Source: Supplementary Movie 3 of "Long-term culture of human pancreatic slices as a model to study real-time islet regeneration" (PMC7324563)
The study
The authors cut live human donor pancreas into slices about 120 µm thick and culture them either on standard transwell inserts or on perfluorocarbon (PFC) membranes, which let oxygen reach the tissue from below. They compare the two settings and test what slices can be used for after days in culture.

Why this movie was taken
It is part of the functional tests of slices after long culture. The slice was kept for 10 days on a PFC membrane, then loaded with the calcium indicator Fluo-4 AM (green, brighter when cytoplasmic calcium rises). Grey is probably backscattered light, but the movie's description does not say. It is a single-panel confocal view of an islet within the slice; the frames carry no labels naming structures. During filming the slice is given 16.7 mM glucose (baseline is 3 mM) and later KCl (30 mM); the frames do not mark when. Frame interval and total duration are not stated. Scale bar 100 µm.

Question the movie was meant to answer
Does calcium change in cells of the slice during these stimuli, and if so, where and when?

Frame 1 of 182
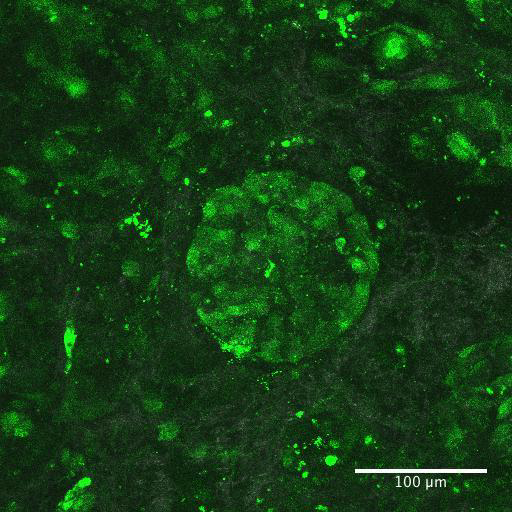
The rounded islet, about 140 µm across, has kept a compact form and a sharp border with the exocrine tissue after 10 days in culture. It should hold mostly beta cells, with alpha and delta cells, capillary remnants and macrophages among them, but Fluo-4 does not tell these types apart. In a working beta cell, glucose metabolism raises ATP, K-ATP channels close, the membrane depolarises, and voltage-gated channels admit the calcium that drives insulin release. High glucose therefore tests the whole chain, whereas 30 mM KCl depolarises the membrane directly and tests the channels even if glucose sensing has failed. Alpha cells may behave differently, since low glucose often keeps them active.

The islet is probably at rest in 3 mM glucose: most of its cells share a modest, grainy Fluo-4 signal, with no group standing out as a coordinated response. A few cells at the rim and a patch at the lower edge are brighter, which could mean higher calcium, heavier dye loading or damage; one frame cannot separate these. Around the islet, exocrine tissue is mostly dim, with scattered bright rounded and spindle-shaped cells, perhaps ductal, stromal or immune, and small clusters of bright granules that may be dying cells or trapped dye.

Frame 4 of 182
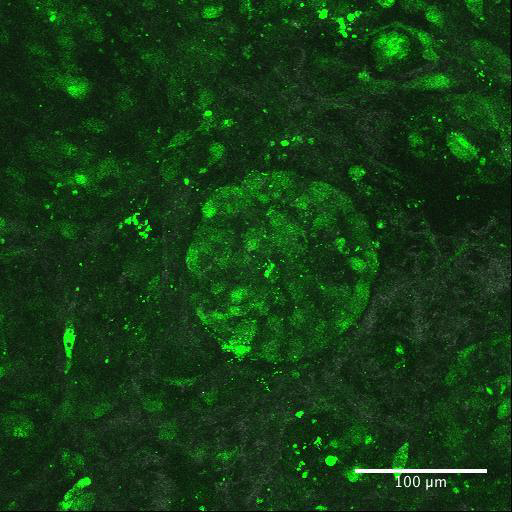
Single cells are changing their calcium independently, while the islet as a whole shows no coordinated response, which fits continued baseline glucose. Outside the islet, a cell near its upper-left border and another farther out in the exocrine tissue turn bright by the current frame, and a spindle-shaped cell well below the islet emerges over the last two frames. Two rounded cells to the islet's left fade meanwhile. Because neighbours rise and fall in opposite directions within three frames, these are probably real calcium changes, but the granule clusters change their pattern slightly, so the optical section may be drifting and slower shifts need caution. In acinar, ductal and stellate cells such asynchronous signals commonly come from IP3-driven store release, perhaps triggered here by ATP from damaged neighbours.

Within the islet, one cell in the lower-left interior and one at the upper-left rim brighten, whereas an elongated cell in the left interior, bright at the start, switches off within two frames. An abrupt switch like that suits an excitable cell ending a burst. Isolated activity in low glucose would suit alpha cells, but Fluo-4 cannot confirm that. The granules look more like trapped dye or debris than signalling cells.

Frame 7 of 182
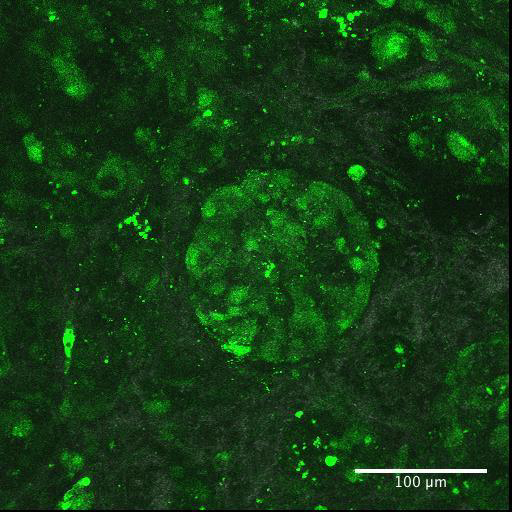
Calcium rises briefly in individual exocrine or stromal cells and then clears within a few frames, while the islet still shows no coordinated rise. The spindle-shaped cell below the islet loses its signal stepwise over about three frames, as expected if pumps return calcium to stores or out of the cell. Others take over: a rounded cell just outside the islet's upper-right border peaks one frame before the current one, and an elongated cell far to the left lights up only now.

Between them, a ring about 25-30 µm wide around a dark centre brightens, then begins to fade. It is probably a small duct or acinus whose coupled cells share the signal, although one large cell with a dark nucleus is possible.

In the islet, the upper-left rim cell and, more slightly, the lower-left interior cell have dimmed, and the left-interior cell that switched off stays dark. A lower-interior patch brightens slightly, too little and too late to call a glucose response.

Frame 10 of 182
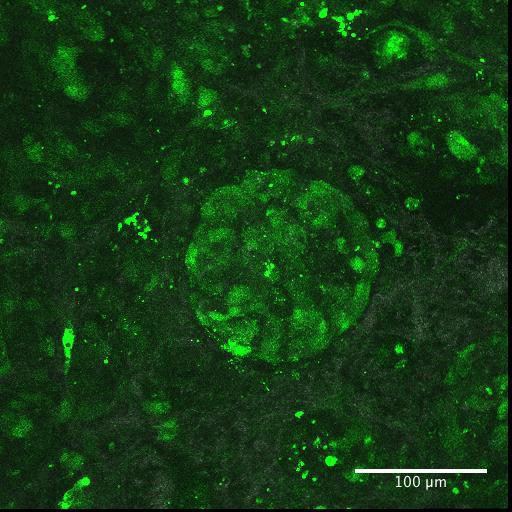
Exocrine and stromal cells keep firing calcium transients one by one, while in the islet several left-side cells change state without a coordinated glucose response. The time course is becoming clearer: calcium rises within a single frame but often clears over several. An elongated cell to the islet's upper left and a cell well below the islet light up only in the current frame, whereas the elongated cell far to the left fades stepwise. That asymmetry fits sudden store release followed by slower pumping. The ring-shaped structure dims all round, so its cells probably share calcium signals, or it is one cell.

Two neighbours just outside the islet's right border, one rounded and one curved, appear together in the current frame. They may be coupled or share a local trigger such as ATP; a perivascular or immune identity is only a guess.

Inside the islet, the lower-left interior cell flashes for one frame, and in the next frame the elongated left-interior cell that had been dark switches back on and stays on, so it can fire repeatedly at baseline glucose. The lower interior and lower-right rim brighten more gradually, which could be calcium or a slow drift of the optical section. The upper-left rim cell fades.

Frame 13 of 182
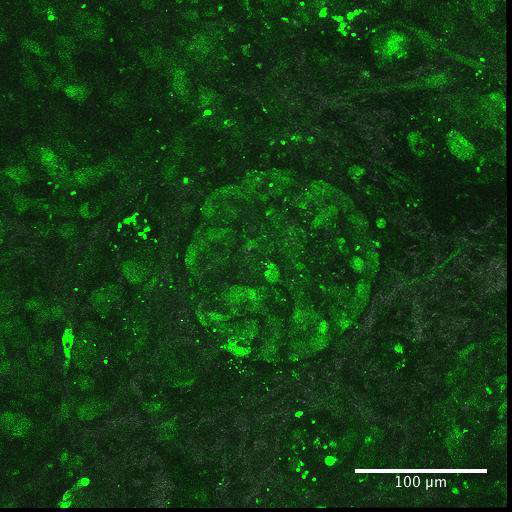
Calcium activity is recruiting more of the exocrine tissue to the islet's left, where several rounded or elongated cells or small clusters light up within two or three frames. A patch at the far left peaks and begins to dim as two others, each about 20-25 µm across, emerge closer to the islet. Farther up, activity appears in successive neighbours in the opposite direction, away from the islet, so no single wave crosses the tissue. Acini whose cells are joined by gap junctions, or ATP passing between neighbours, could produce such local spread, but Fluo-4 shows neither the cell type nor the route.

To the islet's right, the paired cells go dark within two frames, and a long, thin process then fills with signal, probably belonging to a stellate or other stromal cell.

In the islet, a central cell fills abruptly in the first frame of the interval and stays bright, and a cell on the central side of the lower-left group switches on one frame later. The lower-right rim climbs steadily throughout, rather than after them. A small cell at the outer side of the lower-left group switches off, and the upper central islet dims. This is still patchwork activity, not a collective glucose response.

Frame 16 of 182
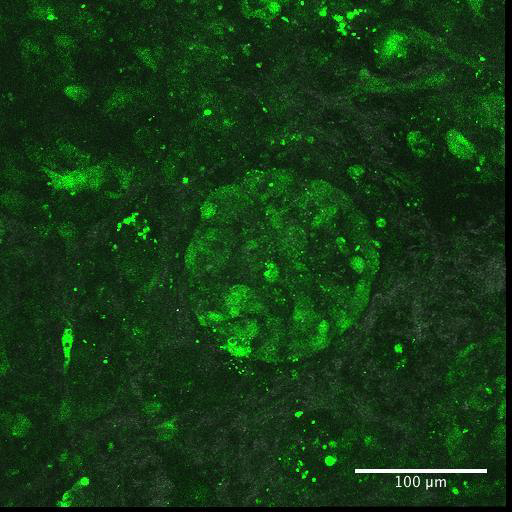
Calcium activity in the exocrine tissue is contracting to one persistent group rather than spreading further. Most of the patches that lit up to the islet's left, including the two closest to it, fade stepwise and are nearly dark now. Up and left of the islet, two active arms join, their junction becomes the brightest part, and the signal settles into a patch about 45 µm across; a curved neighbour on the islet side lights up last. This sequence fits calcium release passing between adjoining cells, probably through gap junctions or local ATP, while cells elsewhere pump calcium away. The granule clusters have slowly altered since the start, so the optical section is drifting, but too slowly to explain these few-frame changes.

To the islet's right, the thin process goes dark, showing that its signal was also brief.

In the islet, several cells switch state at different moments. A small cell right of the centre flashes one frame into the interval, the central side of the lower-left group goes off while its other part brightens, and the elongated left-interior cell ends a bright phase of about six frames within a single frame. The left rim dims, and the upper-left rim cell turns on sharply only now, perhaps the one that fired earlier. All-or-none switching of this kind suggests bursts of electrical activity in individual cells, with no collective glucose response.

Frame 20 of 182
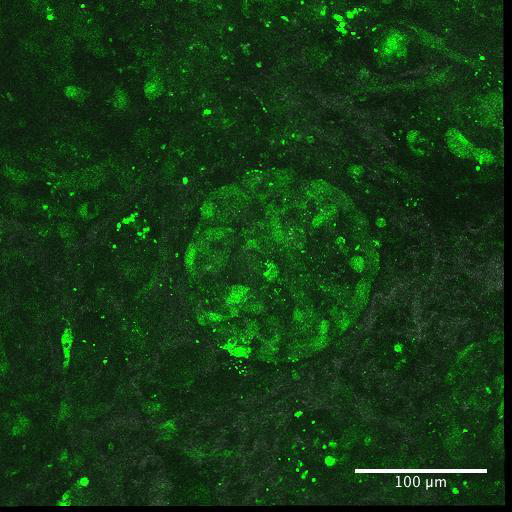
The exocrine group that looked persistent is now clearing its calcium. The patch up and left of the islet fades over about three frames until its site is nearly dark, and its curved neighbour dims with it, as expected if store release stops while pumps keep working. Activity moves elsewhere: farther up, one rounded cell sharpens and brightens, then a neighbour lights up abruptly in the current frame. Beyond the islet's upper right, an elongated active cell is joined at its far end by an adjoining one over the last two frames, so local coupling or ATP signalling remains plausible. A thin process below the islet, probably stromal, also fills.

In the islet, a left-rim cell brightens gradually over several frames, more slowly than the exocrine transients, and a nearby interior arc follows. The upper-left rim cell dims only slightly, so its signal is more sustained than a brief spike. Lower-right cells weaken meanwhile, so there is still no collective glucose response.

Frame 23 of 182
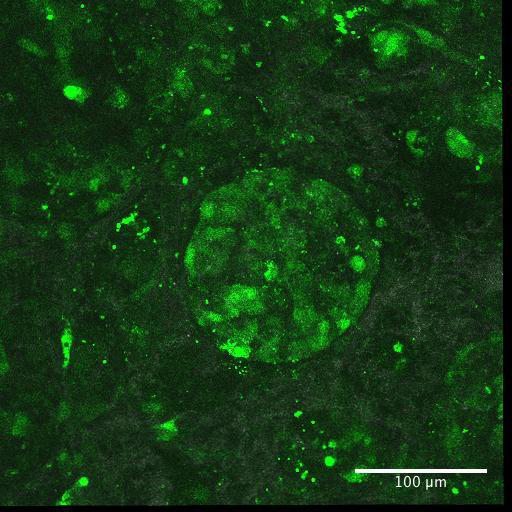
Within the islet, calcium activity is spreading locally rather than switching on as a whole. The lower-left interior group takes in an adjoining area toward the islet centre within one frame and holds it through the current one, outlasting many of the exocrine transients. Neighbouring beta cells coupled by connexin-36 could share depolarisation this way, but this could also be one cell joining independently. Lower-interior and lower-right rim cells also brighten, while an elongated upper-right cell fades and the left-rim cell weakens slightly. With cells moving in opposite directions, there is still no collective glucose response.

In the exocrine tissue, the rounded cell that lit up abruptly up and left of the islet dims within a frame and is nearly dark by the next, as an adjoining patch on the islet side rises, consistent with local handover. Farther left, another rounded cell brightens stepwise, and a strand beside it fills last. Below the islet, an angular, perhaps stellate, cell brightens as the thin process goes dark.

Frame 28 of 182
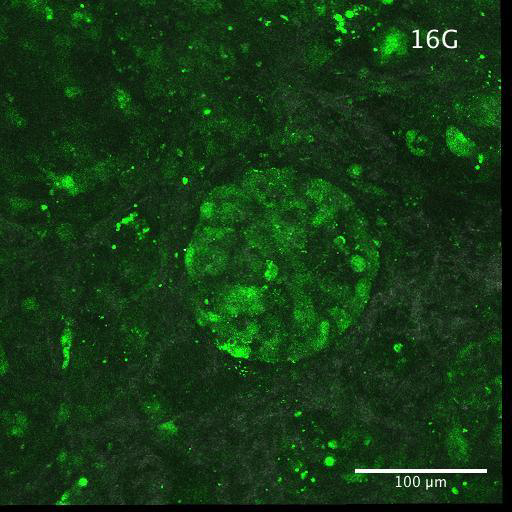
High glucose is now marked as on: the "16G" label appears two frames after the previous one and stays. The earlier frames were therefore probably baseline, and the missing collective response I kept noting there was no failure of glucose sensing. The islet has not yet risen as a whole. Its lower-left group holds for two frames and then weakens, and a lower-right rim cell dims. The elongated upper-right cell that had gone dark comes back in the very frame the label appears. That is too soon for glucose, which must diffuse in and be metabolised before K-ATP channels close, so this cell is probably following its own rhythm. The elongated left-interior cell stays on throughout, having switched on before the label.

Exocrine and stromal transients continue much as before the label. The rounded cell far up and left clears its calcium stepwise, and the angular cell below the islet fades too. Near the islet's upper-left border, a ring about 25-30 µm across, perhaps an acinus or small duct, lights up for two frames and then clears. A cell with short processes farther left fires abruptly, then starts to fade. Nothing yet links these to glucose.

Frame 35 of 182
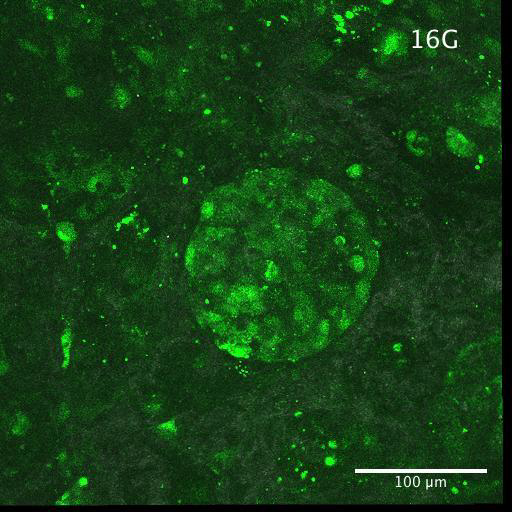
The islet still has not answered high glucose as a whole, about ten frames after the label appeared, but individual cells keep switching on and off. At the outer side of the lower-left group, a small cell that had been silent since early baseline jumps to full brightness within one frame and holds it. The elongated left-interior cell moves the opposite way, going dark for about three frames before switching on again just before the current frame. Such independent plateaus look like bursts in separately excitable cells; both cells were also active before glucose, so the timing does not make them glucose responses. The whole field, cell-poor areas included, has become slightly brighter, so that veil is not islet calcium.

Exocrine and stromal cells remain dynamic. The cell with short processes left of the islet dims, fires again together with an arm toward the islet, then clears within about three frames, so its stores can probably refill and release repeatedly. A faint, broader area takes over there, and a small ring sharpens within it. Just below, a rounded cell with a tapering tail, perhaps stellate or immune, builds calcium over three frames, more gradually than the abrupt transients seen before. A rounded cell just outside the islet's upper-right border brightens only now. Similar activity preceded high glucose, so glucose need not drive it.

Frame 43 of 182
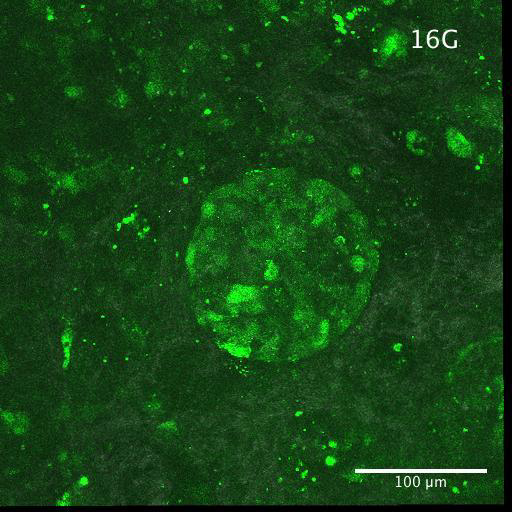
About eighteen frames into high glucose, islet cells begin to flash together briefly, but no lasting rise forms. Three frames into the interval, cells at the lower-right rim, the lower interior and the lower-left rim brighten in the same frame and most fall in the next, covering about one-seventh of the islet. Weak connexin-36 coupling among beta cells could produce this, although the event alone cannot tie it to glucose. The lower-left group then concentrates its calcium into a compact, brighter patch. Meanwhile the elongated left-interior cell and the small cell beside the lower-left group end their plateaus within a frame or two of each other and go dark. The field-wide veil has grown further, by similar amounts inside and outside the islet, so the islet's brighter look now is not a glucose response.

Outside the islet, the tailed cell that built up calcium stays bright for two more frames, then clears over about three. The rounded cell by the upper-right border peaks one frame into the interval and clears on a similar schedule. The small ring to the left dissolves into a diffuse band, from which a compact focus, probably one cell, emerges late. Farther up, a broad patch peaks briefly, then a rounded cell below it fires, again consistent with local handover.

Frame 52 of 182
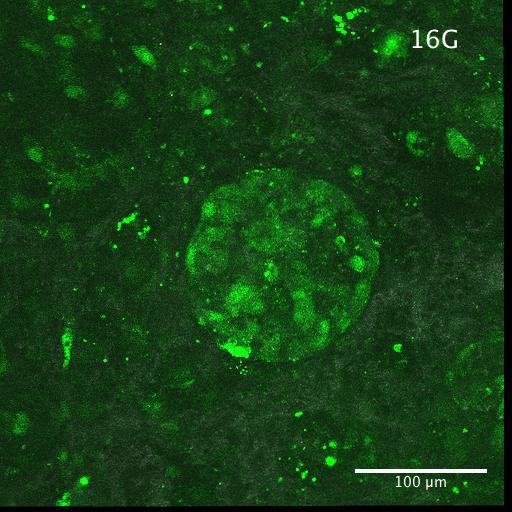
Roughly 27 frames into high glucose, the islet is shifting which cells are active rather than rising together. The compact lower-left patch holds its calcium for about two frames, falls within one, and then stays lower, though still above its surroundings. The elongated left-interior cell runs through another on-phase of about five frames, goes dark, and switches on again by the current frame, repeating at the pace it had before glucose. A patch beside the upper-left rim cell brightens late. An elongated area in the lower interior, probably one or a few cells, brightens clearly only now. If these are beta cells, staggered glucose activation with weak coupling could explain the sequence, but the left-interior cell at least seems to follow its own rhythm. The lower-left group's decline further weakens the case that its earlier peak began a sustained response.

Beyond the islet's upper right, the neighbour joined to the persistently bright elongated cell signals again for about three frames, then clears, so this contact site can fire repeatedly. In the exocrine tissue to the left, the compact focus sinks back into its diffuse band; farther up, one rounded cell fades as another area appears, and an elongated cell fires abruptly in the current frame.

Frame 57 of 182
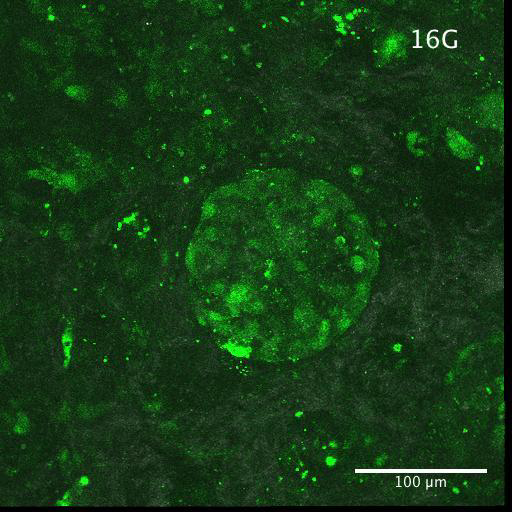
About 32 frames into high glucose, cells across the lower and central islet fire together, but they do not hold their calcium. One frame after the previous one, a central cell flashes sharply, the lower-left group strengthens, the area above the centre rises and the lower interior is still active; roughly a quarter of the islet is raised in that frame, and almost all of it falls in the next. Exocrine cells do not join, so this is an islet event. The overlap is too broad to be likely by chance among independent cells and fits brief, partly coupled beta-cell depolarisation. Glucose may favour it, but a single frame of shared activity is not a sustained glucose plateau. A small cell beside the lower-left group starts a new plateau at the same moment and keeps it after the others fall, while the central cell drops below its previous level. Part of the general dimming by the current frame is the field-wide veil clearing, not calcium loss.

In the exocrine tissue, the elongated cell that had just fired far up and left clears within about three frames. The diffuse band left of the islet becomes active again: a focus builds gradually there and a tapering extension fills last. The shape suggests a stellate cell, but adjoining acinar cells could look similar.

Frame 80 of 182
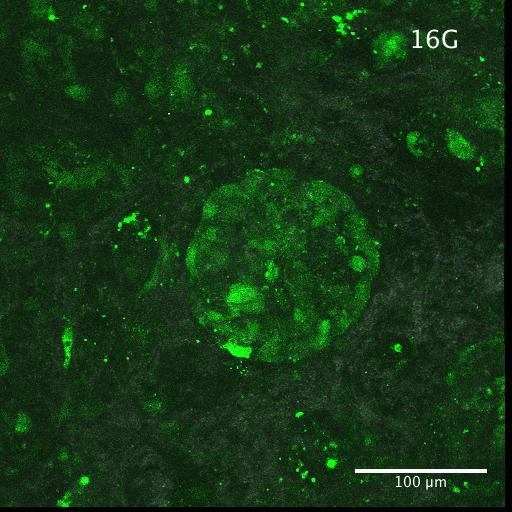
About 55 frames into high glucose, the islet has fired two more brief shared events but still holds no collective calcium rise. Early in the interval a lower-right rim cell flashes, and one frame later much of the lower islet brightens, about a fifth of the islet area, before falling. Later, within three frames of the current one, the same lower-right rim cell, the lower-left rim and a small cell right of the centre light up together. In between, an upper-right area flashes alone. Repeated short synchrony within one sector suggests local coupling, probably through connexin-36, with glucose a possible but unproven promoter. The elongated left-interior cell and the small cell beside the lower-left group go on cycling on and off at their own times, and the lower-left group stays bright as a compact patch about 25 µm wide. The left rim strengthens slightly.

In the exocrine tissue to the left, the focus in the diffuse band stays bright for about four frames with an arm toward the islet, clears, then fires again some 15 frames later before clearing once more. Its return at the same site supports repeated store release and refilling, probably IP3-driven. Farther up, a rounded cell holds a strong signal for several frames while its adjoining part stays dimmer, so calcium is not fully shared there. A thin curved process beside the islet's left border, probably stromal, fills over the last few frames.

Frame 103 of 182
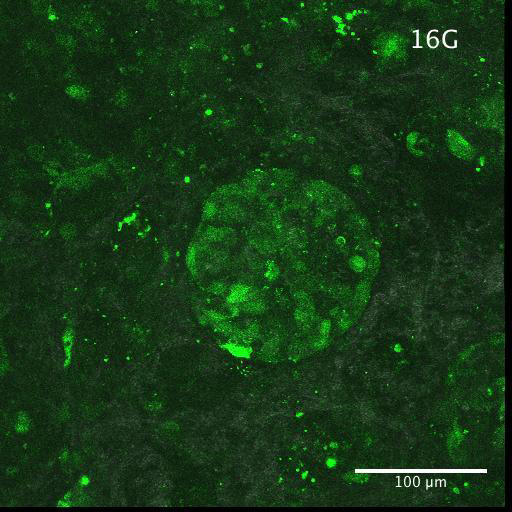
About 78 frames into high glucose, islet cells keep taking turns in abrupt on-phases, and calcium still does not settle into a shared, sustained rise. Two frames into the interval, the lower-left group flashes strongly for one frame, and in that same frame both the elongated left-interior cell and the small cell beside the group switch on, so adjoining cells on this side can start together, perhaps through gap junctions. They then part company: the left-interior cell stays on for about twelve frames, goes dark briefly and returns, while the central side of the lower-left group drops out, recovers and stays on for many frames. An upper-right area flashes once after mid-interval. By the current frame the lower-left patch looks narrower because its central side has just switched off again. The similar cycling before glucose leaves the cause open.

Outside, stromal and exocrine sites fire repeatedly. The thin curved process by the left border loses most of its signal, refills about 11 frames after its first appearance, then clears again. The focus in the diffuse band also refires briefly, and a patch farther up goes dark and returns. Thin processes beyond the upper-right border light up transiently, probably stellate. An angular cell far below and right of the islet brightens only now.

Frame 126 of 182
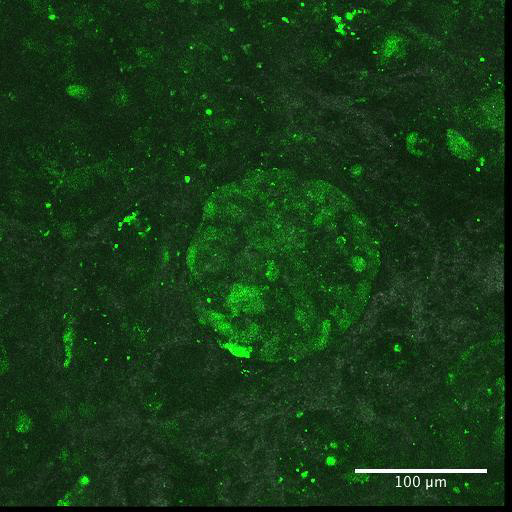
The high-glucose period appears to have ended without a sustained, collective rise in islet calcium: the "16G" label is gone by four frames before the current one, so the slice is probably returning to 3 mM, although washout is likely incomplete. About nine frames into the interval the lower-left group flashes strongly, and over the next two frames the elongated left-interior cell, the small cell beside the group and the group's own central side all go dark. They come back one by one, the small cell first and the left-interior cell last, by about the time the label goes. This joint ending and staggered return suggests that neighbours on this side are coupled loosely, perhaps by connexin-36. Elsewhere a lower-right rim cell and then the elongated upper-right cell flash alone, and a small cell right of the centre stays bright for about three frames. Since the same cells cycled before glucose, their activity does not depend on it.

In the exocrine tissue, the rounded cell far up and left fires, falls back within about five frames, then fires again about 16 frames after its first peak and is already clearing. That suggests store release and refilling that continue through the switch. The diffuse band left of the islet fires twice and clears each time, and the angular cell far below and right goes dark.

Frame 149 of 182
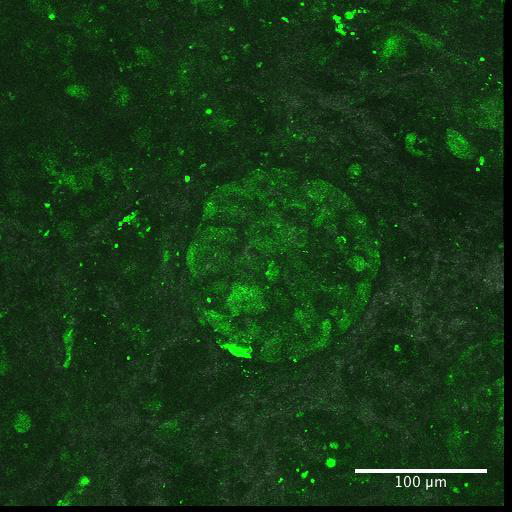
Well after the "16G" label disappeared, the islet settles into neither a clear fall nor a lasting rise, but its cells can still fire together. Early in the interval a central cell, a small cell right of it, an area above the centre and a strip of the lower interior all brighten in one frame, and the lower-left group follows one frame later; about one-seventh of the islet takes part, and most of it is dim again within two frames. Shared firing of this kind outside the labelled glucose period argues against glucose as its sole driver, although incomplete washout remains possible. The lower-left group loses its central side around the middle of the interval, regains it, and ends somewhat dimmer. The small cell beside it, silent for more than ten frames, switches on at almost the same time, and the elongated left-interior cell keeps cycling about every nine frames. Nothing here looks like KCl depolarisation, which should raise calcium in many excitable cells and hold it up.

Exocrine and stromal signalling continues on its own schedule. A cell below and left of the islet fires late and is already faint four frames later, while a patch up and left of the islet gains signal, probably through local IP3-driven store release.

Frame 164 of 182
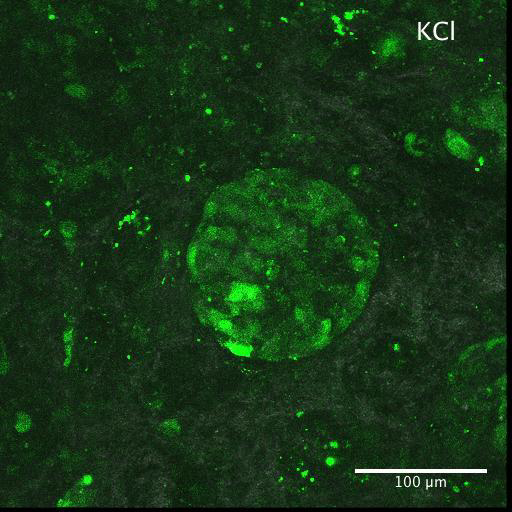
The islet is starting to answer direct depolarisation: the "KCl" label is on by eleven frames before the current one, and several regions then gain calcium and keep it. The main part of the lower-left interior group first sinks to less than half its usual brightness around the label's appearance. A lower-left rim cell leads, rising about four or five frames after the label, and stays bright. The lower-left group follows over about five frames and is strongest now, the left rim climbs, and the upper-right interior, quiet through high glucose, rises gradually from about seven frames after the label. The sustained rise in neighbouring and distant cells fits raised potassium opening voltage-gated channels, with the stagger probably reflecting delayed delivery or uneven excitability. The centre and upper-left rim have not yet risen, and a small central cell dims. The granule clusters are changing again, so the optical section is shifting slightly and individual edges should be read with care.

Exocrine cells do not rise together: rounded cells far up and left and at the islet's upper-right border each fire shortly after the label appears and then fade. Acinar and stellate cells elsewhere also fail to signal when potassium depolarises them [PMC6046068]. A curved band far right of the islet, perhaps a duct or vessel wall, gains signal late.

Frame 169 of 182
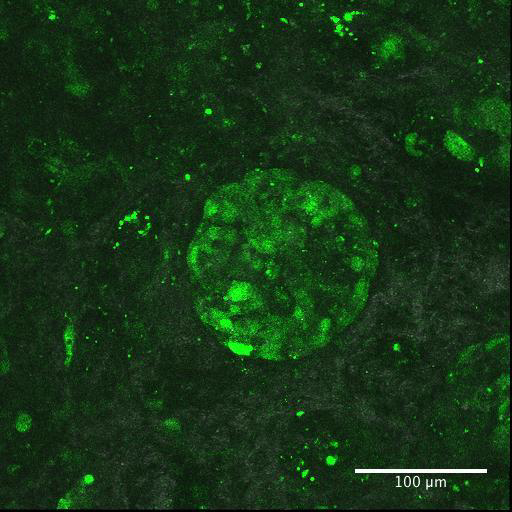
Depolarisation by KCl is now recruiting much more of the islet, including the central cells that had stayed level. A central cell brightens two frames into the interval, another just above it follows, and the two merge into a bright strip before the signal broadens and softens. The upper-left rim cell and lower interior also gain calcium, and the upper-right interior, which had been climbing, jumps to its peak in the current frame. Over the last frames about 40% of the islet area stands clearly above its pre-KCl level, far more than in any earlier event. The order runs from the lower-left rim and interior toward the centre and upper rim, which fits potassium reaching cells at different times and opening voltage-gated channels, perhaps helped by coupling. The optical section is still shifting slightly, but jumps within one frame are too fast for that drift.

The lower-left interior group loses its central side after the surge but otherwise stays high. The "KCl" label disappears in the current frame, yet the islet has not fallen, as expected if potassium clears slowly.

Exocrine tissue shows no matching rise, and a rounded cell left of the islet flashes early in the interval and fades, so the recruitment is largely islet-specific.

